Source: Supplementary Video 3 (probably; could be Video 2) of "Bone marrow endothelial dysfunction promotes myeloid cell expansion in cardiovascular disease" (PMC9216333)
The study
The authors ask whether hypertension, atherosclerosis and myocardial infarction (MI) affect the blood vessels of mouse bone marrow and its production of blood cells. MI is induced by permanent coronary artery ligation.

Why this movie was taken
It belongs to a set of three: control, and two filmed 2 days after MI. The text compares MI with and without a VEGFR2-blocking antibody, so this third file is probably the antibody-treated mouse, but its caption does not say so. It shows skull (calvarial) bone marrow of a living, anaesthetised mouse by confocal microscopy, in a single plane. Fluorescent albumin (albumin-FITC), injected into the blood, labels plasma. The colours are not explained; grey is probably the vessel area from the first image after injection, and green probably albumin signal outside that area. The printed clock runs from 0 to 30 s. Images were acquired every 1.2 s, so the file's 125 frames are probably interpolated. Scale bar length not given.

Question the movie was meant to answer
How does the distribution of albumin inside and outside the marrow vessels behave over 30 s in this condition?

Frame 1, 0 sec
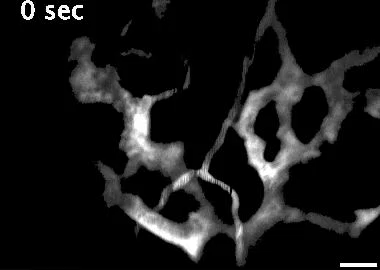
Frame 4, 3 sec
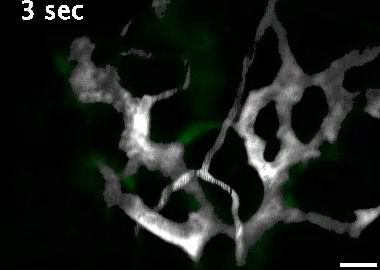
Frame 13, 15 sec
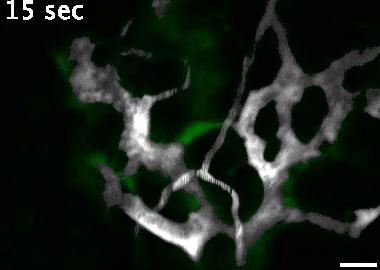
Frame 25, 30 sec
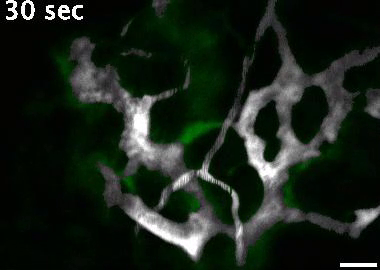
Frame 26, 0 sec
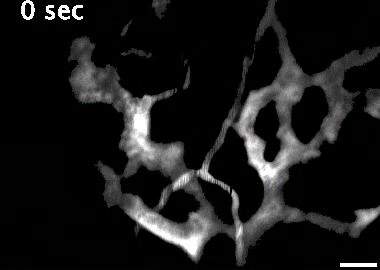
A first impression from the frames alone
A probable vessel link fills with albumin over about 10 s between sinusoids that are already full. Seen: the band is absent at 0 s, faint at 1 s, nearly doubles between 3 and 10 s, then stays level to 30 s with sharp edges and no broadening. Its neighbours already hold albumin in the first image. Established: leaked tracer should blur outward, whereas a lumen plateaus once its plasma matches the blood. Inference: this is a lumen with delayed plasma exchange, perhaps a slow arteriole-to-sinusoid link, a vessel briefly plugged by blood cells, or one just reopening. Such units would make marrow perfusion uneven within tens of micrometres or so (scale length not given). A lymphatic-like or perivascular channel is a less likely alternative. If the band was counted as outside the vessels, it would also inflate a leak measure.

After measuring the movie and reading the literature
A marrow vessel left off the map brightens late
In one mouse, a curved band counted as outside the marrow vessels lies on a walled blood vessel visible in the paper's own stained image, and it brightens over about 10 seconds, but the movie's frozen vessel map cannot show whether it truly lagged behind its neighbours.

The test that would prove a filling delay, plasma brightness over time inside the neighbouring vessels, cannot be run: the movie shows those vessels as one still picture. What follows rests on one band, in one mouse, filmed once; the file's five loops repeat the same 25 frames.

The movie shows plasma albumin in skull marrow two days after infarction. A curved green band joins the blunt corner of a left-hand sinusoid to the crossing of a thin vessel. Its brightening is real: green signal 25 at 1 s, 39 at 3 s, 70 at 10 s, then flat at 72-76, without lateral drift or saturation. It widens mildly, 5-20%. Its absence at 0 s is imposed, because everything outside the vessel map is black in the first frame.

The inference that it is a lumen is well supported by the paper itself. Fig. 6d prints the same field stained for endothelium. At the band lies a tube with two walls and a dimmer interior, opening into the sinusoid corner and matching the green shape. The match is by eye. The pale haze above also overlies a large stained vessel, so the first-image threshold missed vessels here. The effect on leak is small: the band gives about 3% of the rise in outside signal, and leaving it out does not lower the relative rate (hand-drawn outlines).

Whether filling was delayed stays open. For: the middle and right begin at 0.25 and 0.18 of their final level, against a median of 0.44 for other bright outside areas, and both ends lead the middle. Sinusoidal blood near 0.2 mm/s (PMC7156750) should fill 40 um in a fraction of a second (inference). Against: these values lie within the spread of other pixels (0.17-0.67), the whole field rises over the same ten seconds, and one shared time shape fits the band better than diffusion from its ends (0.067 against 0.084). I put a genuine local delay at about 45%. Its cause is untested, and neither other movie shows a matching band (0 of 2).

The paper shows this vessel but, in the passages read, does not discuss it or its timing. Uneven marrow perfusion is known in leukaemia (PMC5598545). Whether the link is arteriolar is unproven, since both endothelial markers share one colour. The raw recording would settle the delay.

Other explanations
1. Whole-field bolus rise plus threshold and display effects, no local delay (about 50%). For: frozen grey; frame 1 masked; all regions rise together, with common steps near frames 4 and 8; separable model rms 0.067. Against: low early fraction in the middle and right of the band, the same in five encodings of the one event; rest-of-field curve fits worse (rms 0.107).
2. Slow two-ended filling or a near-stagnant segment (about 30%). For: ends lead, middle completes late; two-ended diffusion with measured ends reaches rms 0.084 at about 58 um2/s. Against: fits worse than the separable model and was still improving at the largest value tried, so it does not discriminate; the left end also completes late.
3. Temporary cell plug or reopening vessel (about 15%). For: step at the right end at frames 3-5. Against: no blood cells resolved in the band.
4. Albumin leaked into tissue (about 4%). For: green by the authors' rule; mild broadening. Against: two stained walls on the same track, fairly sharp edges, plateau.
5. Lymphatic or perivascular channel (about 1%). One paper, abstract only, reports no lymphatics in skull marrow (PMC12447874).
Separate points: lateral focus or stage drift is not supported (shift 0.05 px or less), but axial motion was not measurable. An arteriole-to-sinusoid link is unproven: the thin striped vessel may only cross above, and CD31 and Sca-1 share one colour.

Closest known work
Nearest, opened: PMC9216333, same field; shows the stained vessel and the green band but treats green as outside vessels. What is left as new is only that this band is a missed lumen and has a slow time course in one event.
PMC7156750 (opened, keyword passages): mouse calvarial marrow; arterioles 6.3 um and 2.1 mm/s, sinusoids 20.8 um and 0.2 mm/s, with a roughly 40 um arteriole-to-sinusoid transition zone. The band's length resembles that zone; at 0.2 mm/s it would fill in about 0.2 s (inference). The passages read do not describe delayed filling.
PMC5598545 (opened, keyword passages): control marrow perfused homogeneously by isolectin, poorly perfused areas in leukaemia; leak measured minutes after injection. Same theme of uneven perfusion; different disease, label and timescale.
PMC5766835 (opened, keyword passages): leukaemia cell clusters compromise marrow blood flow; no comparable plasma delay in the passages read.
PMC7736317 (not opened, abstract only): time-lapse dextran leakage modelled by compartments in leukaemic marrow; closest method, unchecked.
PMC12447874 (not opened, abstract only): no evidence of lymphatics in skull marrow.
Searches for delayed or intermittent marrow perfusion found no direct match; coverage is open-access titles and abstracts only.

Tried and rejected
Lateral drift: none measured. Saturation: not reached. Compression as the cause of the order along the band: similar in five separately encoded loops, though coarse. Diffusion model: fits worse than a shared time shape, not discriminating. Leak inflation: with hand-drawn outlines, the band is 0.8% of outside area, 4-7% of outside green and 3.4% of the increase from frame 2 to 25; removing it changes relative slope from 0.0260 to 0.0262 per s, and removing the neighbouring stained large vessel too gives 0.0269. The absolute slope falls slightly (0.283 to 0.276 to 0.270). So the first reader's point holds slightly for the absolute outside signal and not for the relative rate. The authors' I_out/I_in could not be recomputed because I_in is frozen. A front speed was dropped, because ends and middle do not rise in one simple sequence.

